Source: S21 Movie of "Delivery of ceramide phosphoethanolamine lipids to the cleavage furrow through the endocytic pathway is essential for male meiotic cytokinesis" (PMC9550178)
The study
The authors study the sphingolipid ceramide phosphoethanolamine (CPE) in Drosophila testis, using cpes mutants, which lack the enzyme that makes CPE. They film spermatocytes in cysts released from dissected testes into insect culture medium, and study membrane lipids, endosomes and the division machinery during male meiosis.

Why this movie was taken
It shows cpes mutant spermatocytes carrying two markers; a control cyst with the same markers is in another movie (S18). EYFP-Rab7, under its own promoter, marks late endosomes (green). mRFP-Anillin, driven by tubulin-Gal4, marks the contractile ring (red/orange). Single panel, shown as a 3D volume inside a box frame. Spinning disk confocal; the methods give z stacks of about 80 slices, 0.5 µm per slice, every 2 min. The printed clock runs from 0 to about 80 min over 41 frames. Scale bar 10 µm. The caption does not state the meiotic stage; the methods describe imaging of meiosis I.

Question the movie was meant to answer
In spermatocytes that cannot make CPE, where are the Rab7-marked endosomes relative to the anillin signal, and does this change over time?

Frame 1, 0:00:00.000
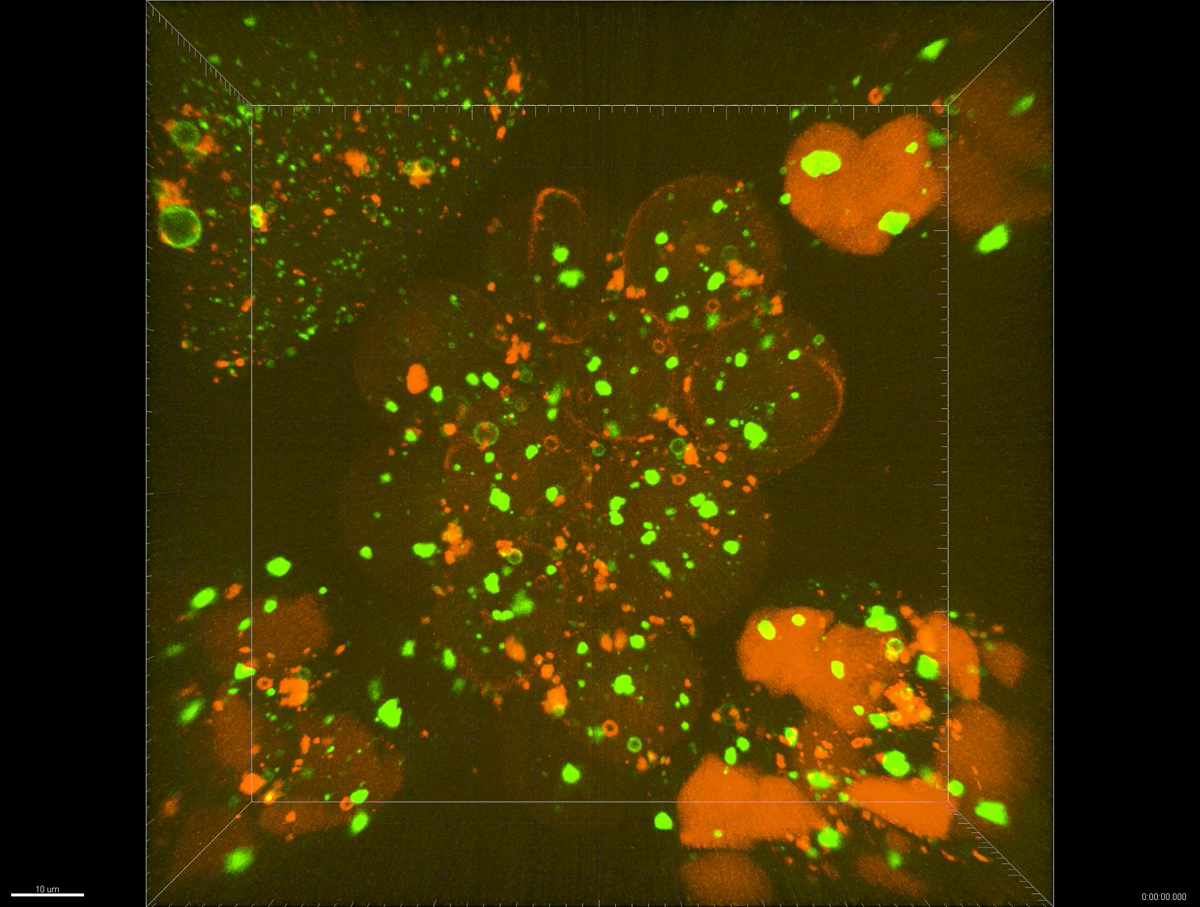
These are meiotic germ cells from a *Drosophila* testis. Spermatocytes develop in a cyst of sixteen, joined by ring canals left from incomplete earlier divisions. In other work, anillin is nuclear in interphase, then moves to the cortex and marks the equatorial band where actomyosin assembles and constricts. Cytokinesis here also needs new membrane, and endosomes are one possible source. These cells cannot make CPE, so the movie tests where Rab7 late endosomes sit relative to the anillin ring when membrane lipid composition is altered.

The central cyst appears to have entered division but shows no clear cleavage furrow. Its large cells lack the bright anillin-filled bodies, probably nuclei, seen in neighbouring groups that are likely still in interphase. Instead, anillin is spread faintly through the whole of each rounded cell, as expected if a nuclear store has been released, and is stronger along a few cortical arcs and one elongated loop, perhaps equatorial bands beginning to form. Small anillin rings, about 2 µm across, may be ring canals, which measure 1–2 µm in this tissue [PMC8870657]; the irregular clumps are harder to assign and could be aggregates.

Rab7 endosomes are large, compact bodies, some clustered and a few hollow with a labelled rim, scattered through the cells with no obvious enrichment along the anillin arcs. Whether this size and scatter are mutant traits requires the control cyst.

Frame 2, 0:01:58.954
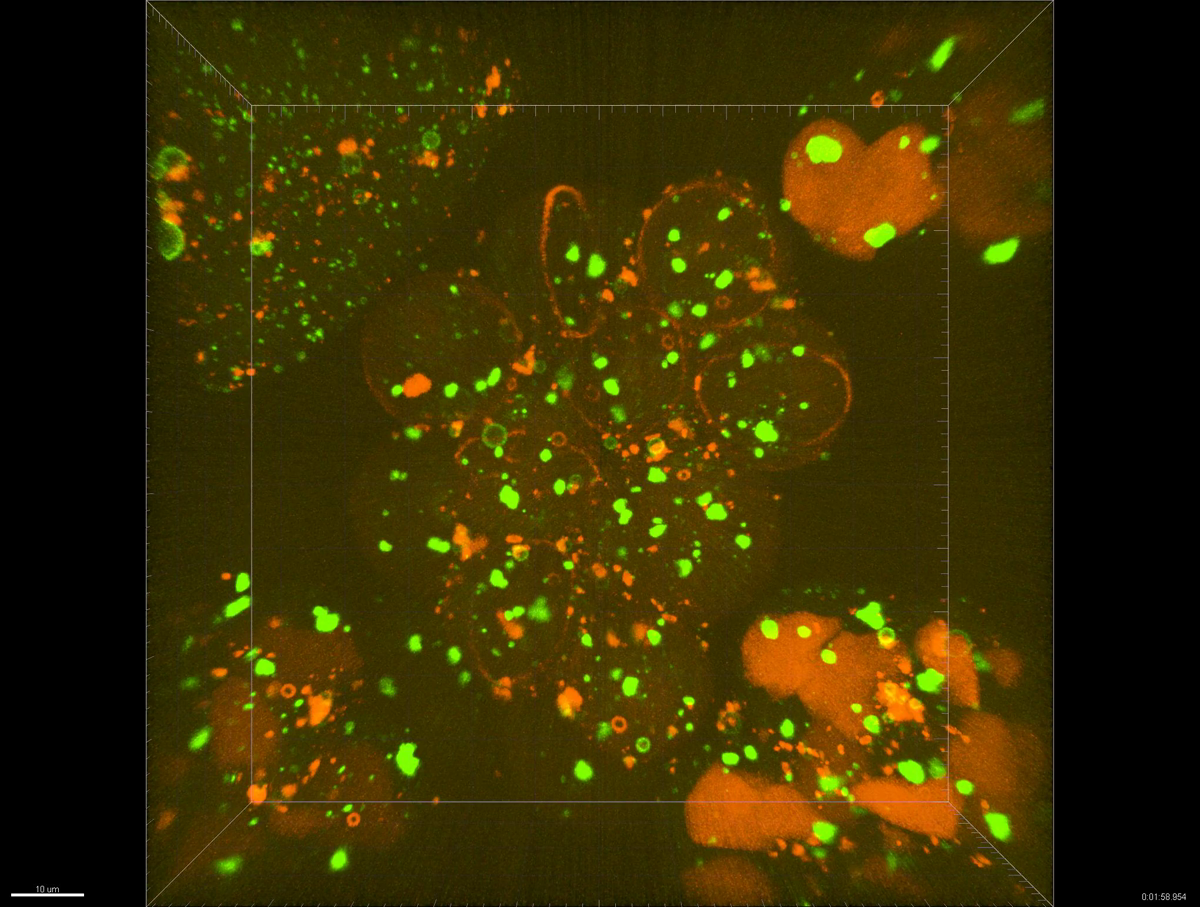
Several cells of the central cyst are assembling contractile rings almost in step, which suggests that cyst-mates joined by ring canals are entering anaphase together. Within two minutes, anillin's faint cortical signal has sharpened into thin, more continuous bands: the arc in one outer cell now runs most of the way round as an ellipse, the elongated loop is brighter, and new arcs appear in neighbouring cells. The nuclei of surrounding groups and the cytoplasm of the dividing cells dim by about 15–20% at the same time, probably by bleaching, so the brightening bands must reflect real local recruitment. In other work, spindle signals activate Rho1 at the equator, where anillin links actin, myosin and septins to the membrane. That early step seems to proceed without CPE.

The bands, seen at different tilts, still span roughly a whole cell, about 20 µm, so constriction is not yet evident.

Rab7 endosomes have shifted slightly, partly with whole-cyst drift. They remain scattered, many within the ring outlines, without lining up along the anillin bands.

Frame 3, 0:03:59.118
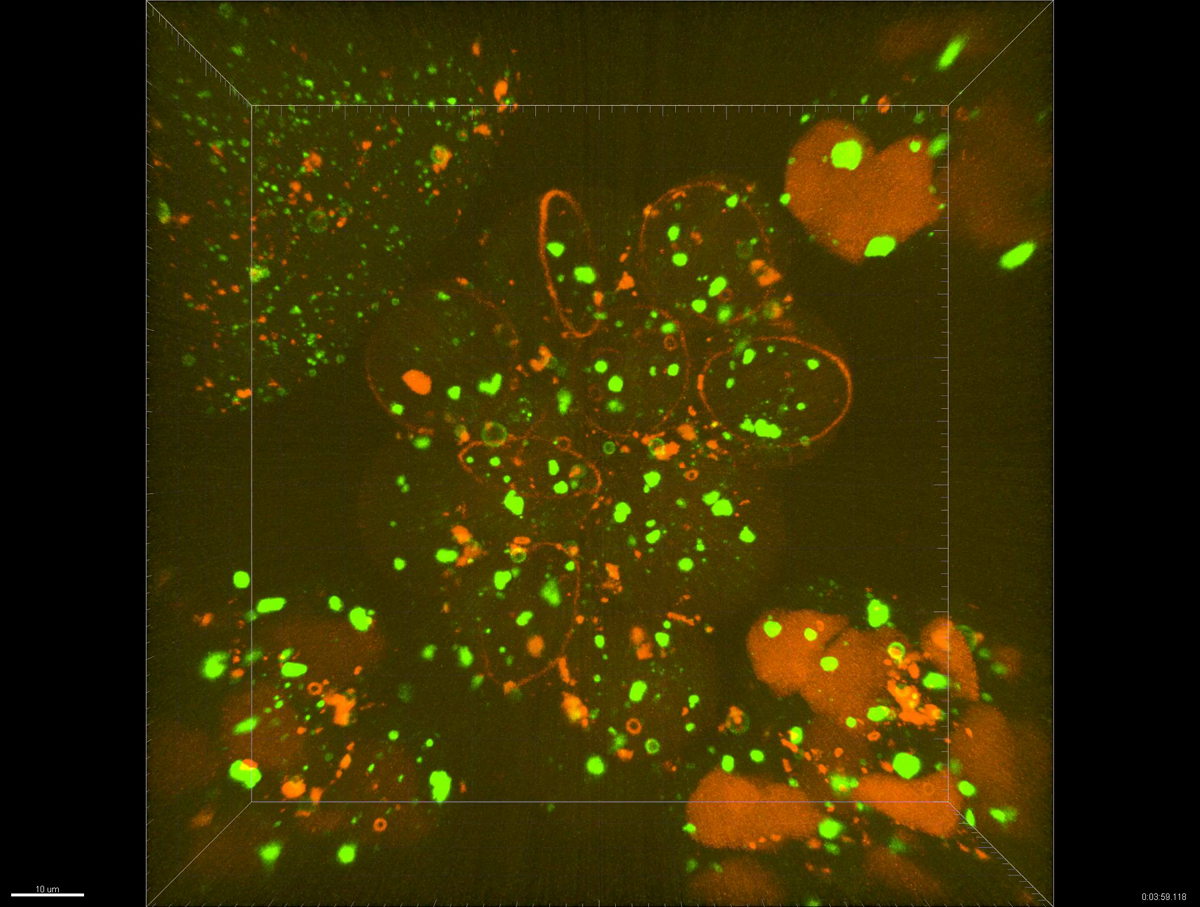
The contractile rings are still filling in: more anillin is joining the equatorial cortex, but the cells are not yet pinching. An inner cell that had only broken arcs now has an almost closed elliptical band, and a central cell and a lower one show more continuous outlines. The outer cells are slightly ahead, with brighter bands, so the cyst-mates are close to synchrony but not exact. The rings keep nearly the same spans, about 20 µm in the best-resolved outer cell, which fits a phase when actomyosin is probably being gathered and aligned before it shortens the ring.

Rab7 endosomes move individually by a micrometre or two; the pair inside the narrow outer ring has moved apart, for example. They show no shared movement toward the anillin bands, and occasional overlaps could be projection through depth. Similarly large endosomes occur in the neighbouring, probably interphase cells, so their size is unlikely to arise from division itself.

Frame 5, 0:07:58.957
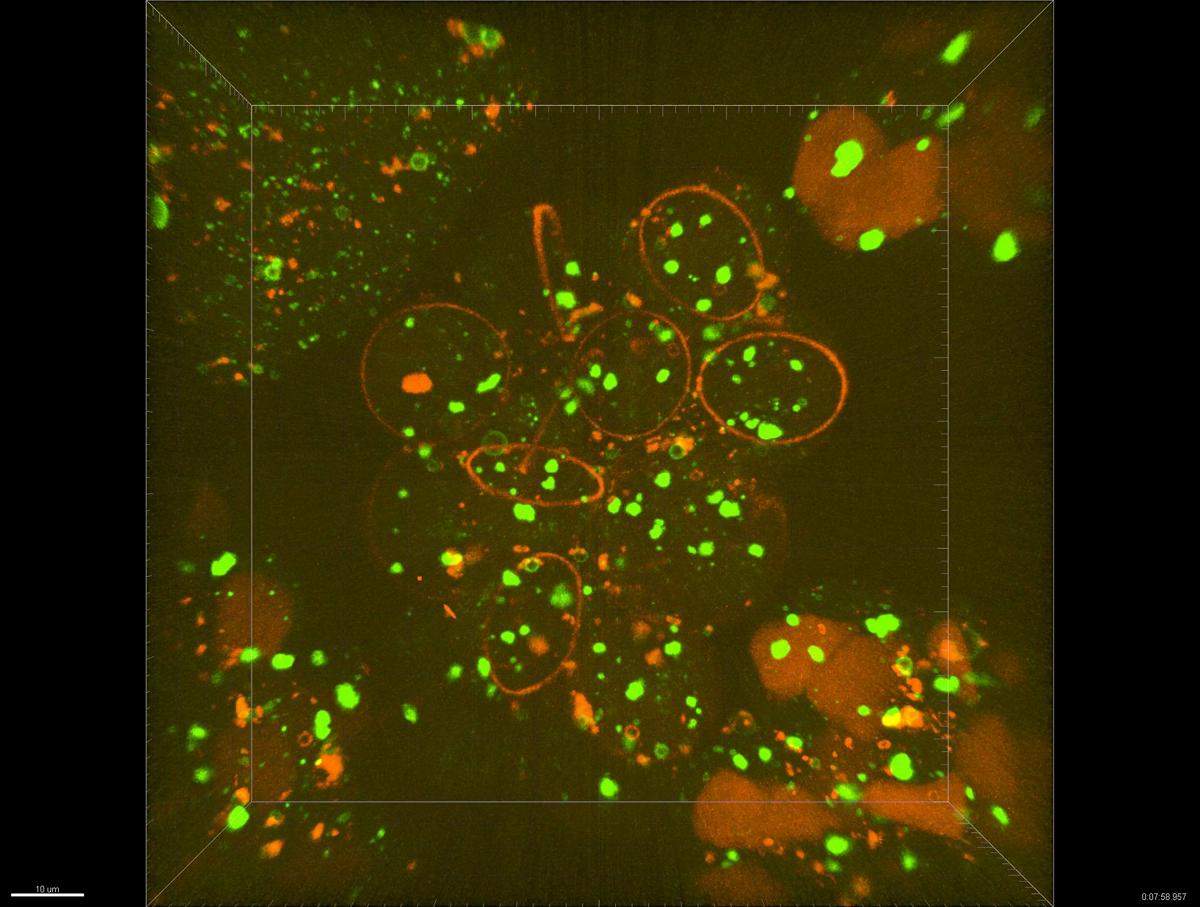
Ring assembly is now nearly complete across much of the cyst: at least six cells carry continuous anillin bands, and the faint left-hand outline has become a full, thin circle. Two fainter circles are emerging lower in the cyst, so the remaining cells follow within minutes. Anillin is evidently recruited and joined into closed rings without CPE.

Constriction is slight at most. The brightest ring still spans about 20 µm and the upper one is perhaps a micrometre or two narrower, a difference that tilt could produce. The narrow outer loop has turned edge-on into a nearly straight band, so its thinning reflects reorientation of the cell rather than ingression.

Rab7 endosomes remain dispersed and do not collect on the bands as these strengthen. Many appear within rings seen face-on, but that view runs roughly along the spindle axis, so they could lie toward the poles or in the ring plane. Two lie close beside the edge-on band, suggesting that at least some late endosomes remain near the equator.

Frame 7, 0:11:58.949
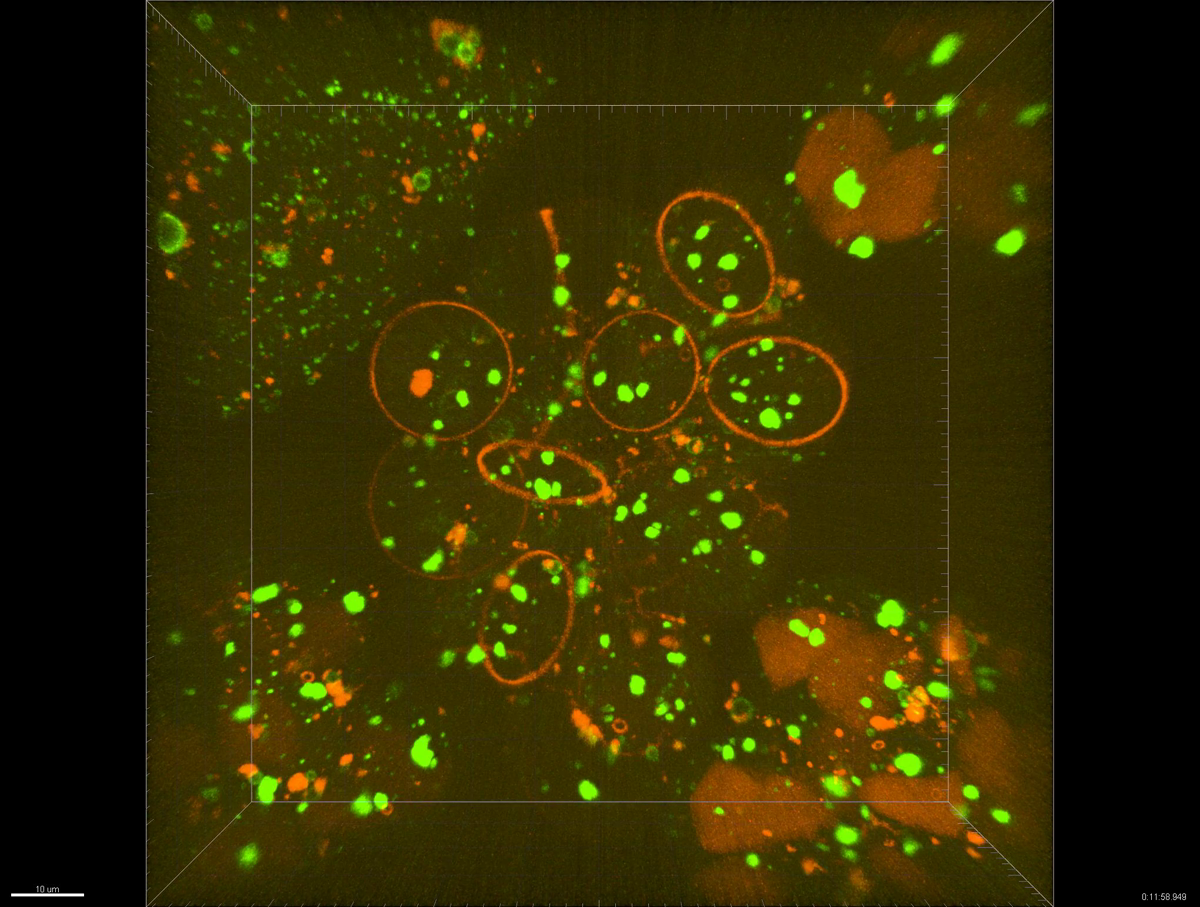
The rings are beginning to constrict, slowly and together. Over four minutes the brightest ring shortens by nearly 1 µm along its longest axis, to about 19 µm, and the left-hand and lower rings each lose about 1 µm or a little more. Tilt should barely affect the longest span of a circle, so the shared decrease points to real shortening, probably as myosin starts to pull on aligned actin. Anillin also brightens in the left and upper rings, so bands are still filling in as they tighten, and neither step has required CPE.

Of the two late cells noted earlier, the one on the left now has a full, thin circle about 21 µm wide. The one on the right still has only irregular anillin threads, so it did not follow as I expected.

Rab7 endosomes still do not gather on the shrinking rings. Two now overlie the edge-on band, which suggests they lie near the equatorial plane, but projection through depth cannot show whether they touch its cortex.

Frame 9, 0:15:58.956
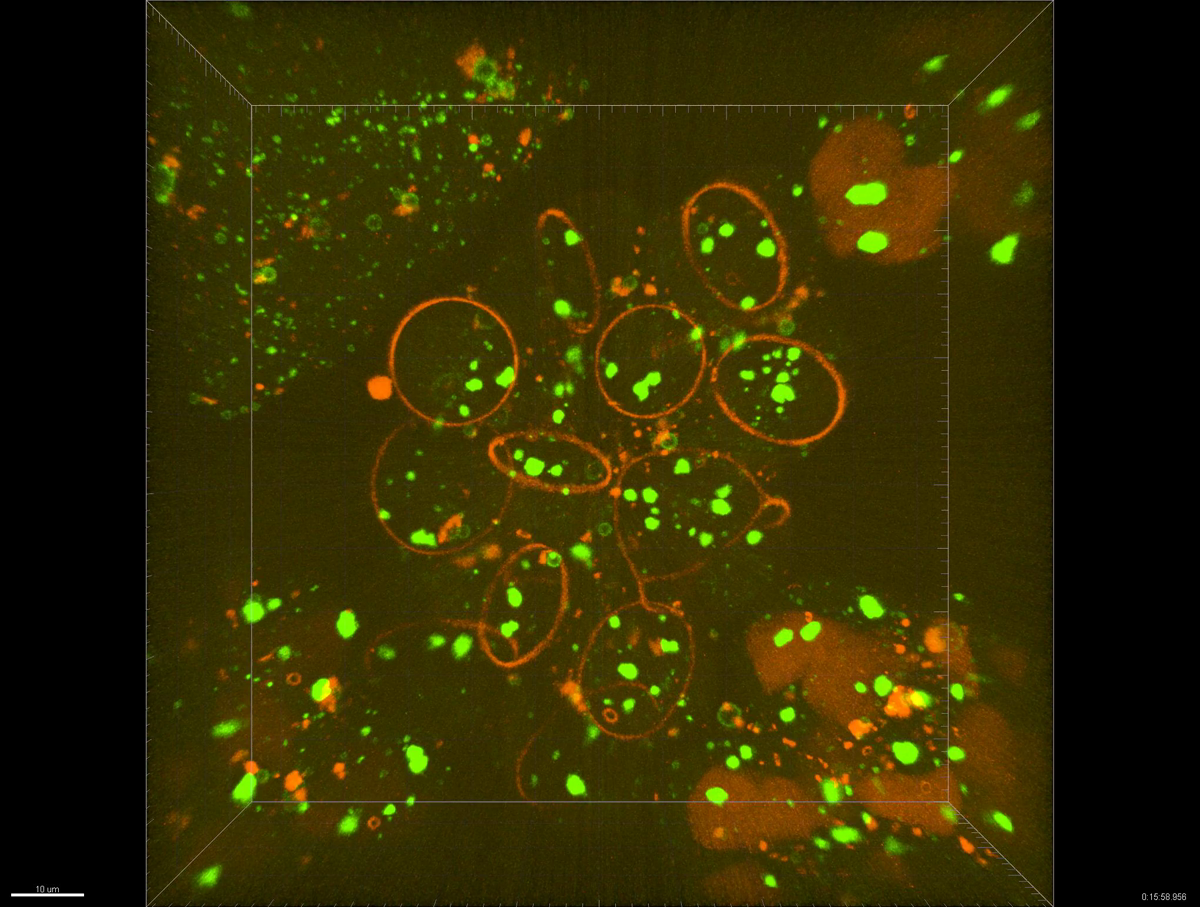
Constriction is now clear in the cells that lead. Over four minutes the left-hand ring shrinks steadily from about 19 to 17 µm while its anillin band brightens, and the middle, lower and brightest rings each lose about 1 µm. Myosin is probably shortening rings that, at least in the left-hand cell, still gain anillin.

The late cells are catching up: the right-hand one, which I described as failing to follow, has joined its threads into a nearly continuous outline, and the cell below it has gained a thin, full ring. Faint arcs appear in two more places. The right-hand outline is less regular, with a tail that reaches the new ring of the cell below and a small side loop, so anillin may not yet be gathered into one band.

Rab7 endosomes still do not line the shrinking rings. The edge-on ring has tilted open with two endosomes still within or beside it, strengthening the case that they lie near the equator. Elsewhere, a large anillin clump crosses the left ring's outline without disturbing it, probably at another depth.

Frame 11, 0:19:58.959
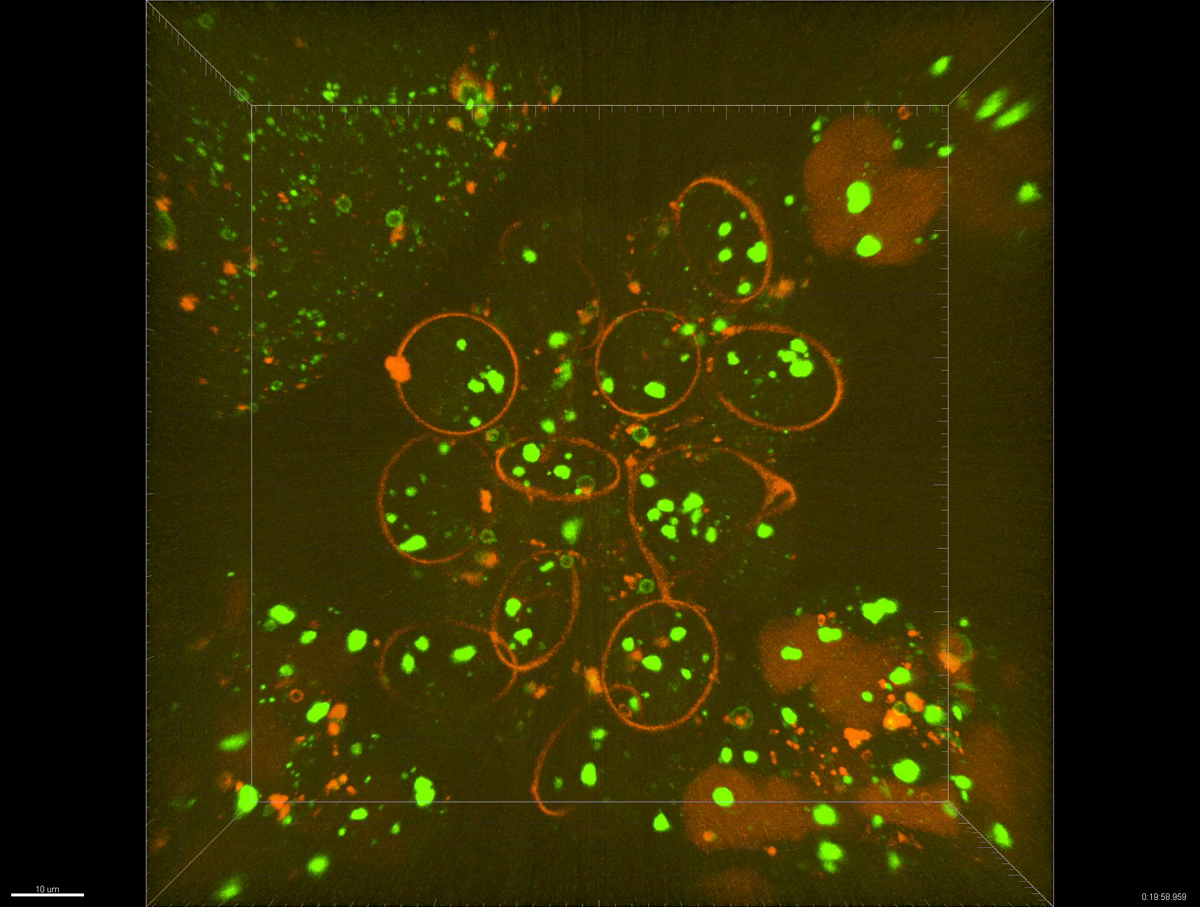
The cyst-mates are diverging: the late cells are still building rings while some leading cells lose anillin from theirs. The upper narrow ring, closed four minutes ago, is now faint, broken arcs spread wider apart, and the brightest and upper-right rings have thinned along one side. Nuclei in neighbouring cells dim by only about 6% over the same interval, too little for bleaching to explain this; the rings may be weakening, although tilt could dim one side. Constriction has also slowed, with the left-hand ring shrinking by less than 1 µm, to about 16 µm.

In contrast, the late ring below the right-hand cell tightens from about 19 to 18 µm and brightens, and the lower-left cell has almost closed a band. In the right-hand cell, the side loop has collapsed into a dense wedge and the tail has thickened while the far outline fades. Its cortical anillin is probably bunching locally instead of forming an even band.

Rab7 endosomes there have drawn together into a looser group near the middle of the cell, away from most of its cortex, and those in the brightest ring are also more grouped. They still do not line the rings.

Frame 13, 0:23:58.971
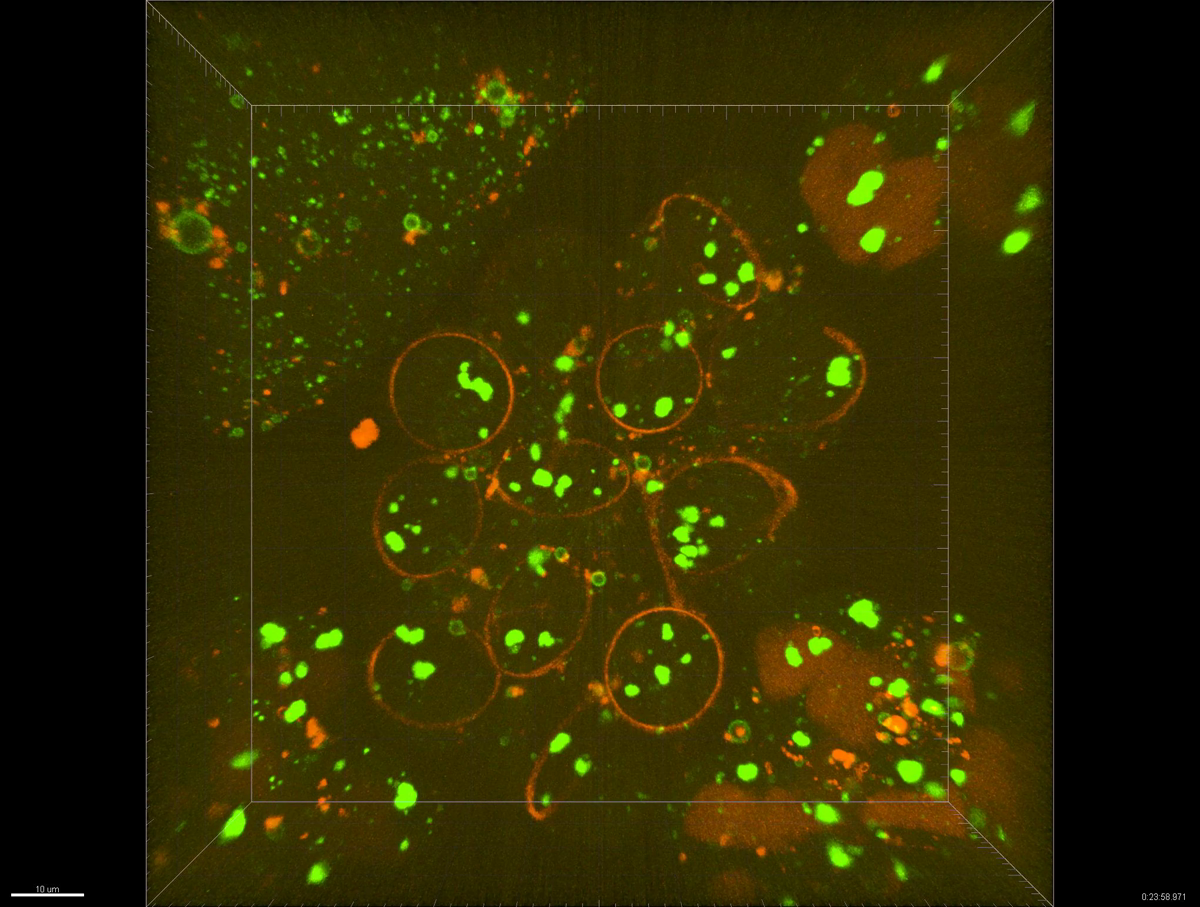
Constriction has stalled in several leading cells, and their rings are now losing anillin or reopening. The brightest ring of earlier frames has broken down to an arc on its outer side, the upper-right ring has lost its inner side, and the upper narrow one is gone. The left-hand and middle rings stay near 16.5 and 14.5 µm. The narrow elliptical ring in the centre dims while its longest span grows from about 16.5 to 18 µm, more than tilt should produce, and the leading ring low in the cyst widens by a similar amount. Neighbouring nuclei dim by about 15%, which cannot open a ring or remove one side of it, so these bands are probably detaching or relaxing, perhaps because CPE-deficient membrane anchors them poorly. In spermatocytes depleted of COPII vesicle proteins, rings likewise form and then leave one side of the membrane [PMC11050551].

The late ring below the right-hand cell stays bright and rounds up, and the late lower-left cell completes its circle, so assembly still works. In the right-hand cell, the anillin wedge spreads into a thick cortical band.

Rab7 endosomes continue to gather: those in the broken ring form one compact mass within a few micrometres of its surviving arc, through clustering or fusion. Elsewhere they still do not line the rings.

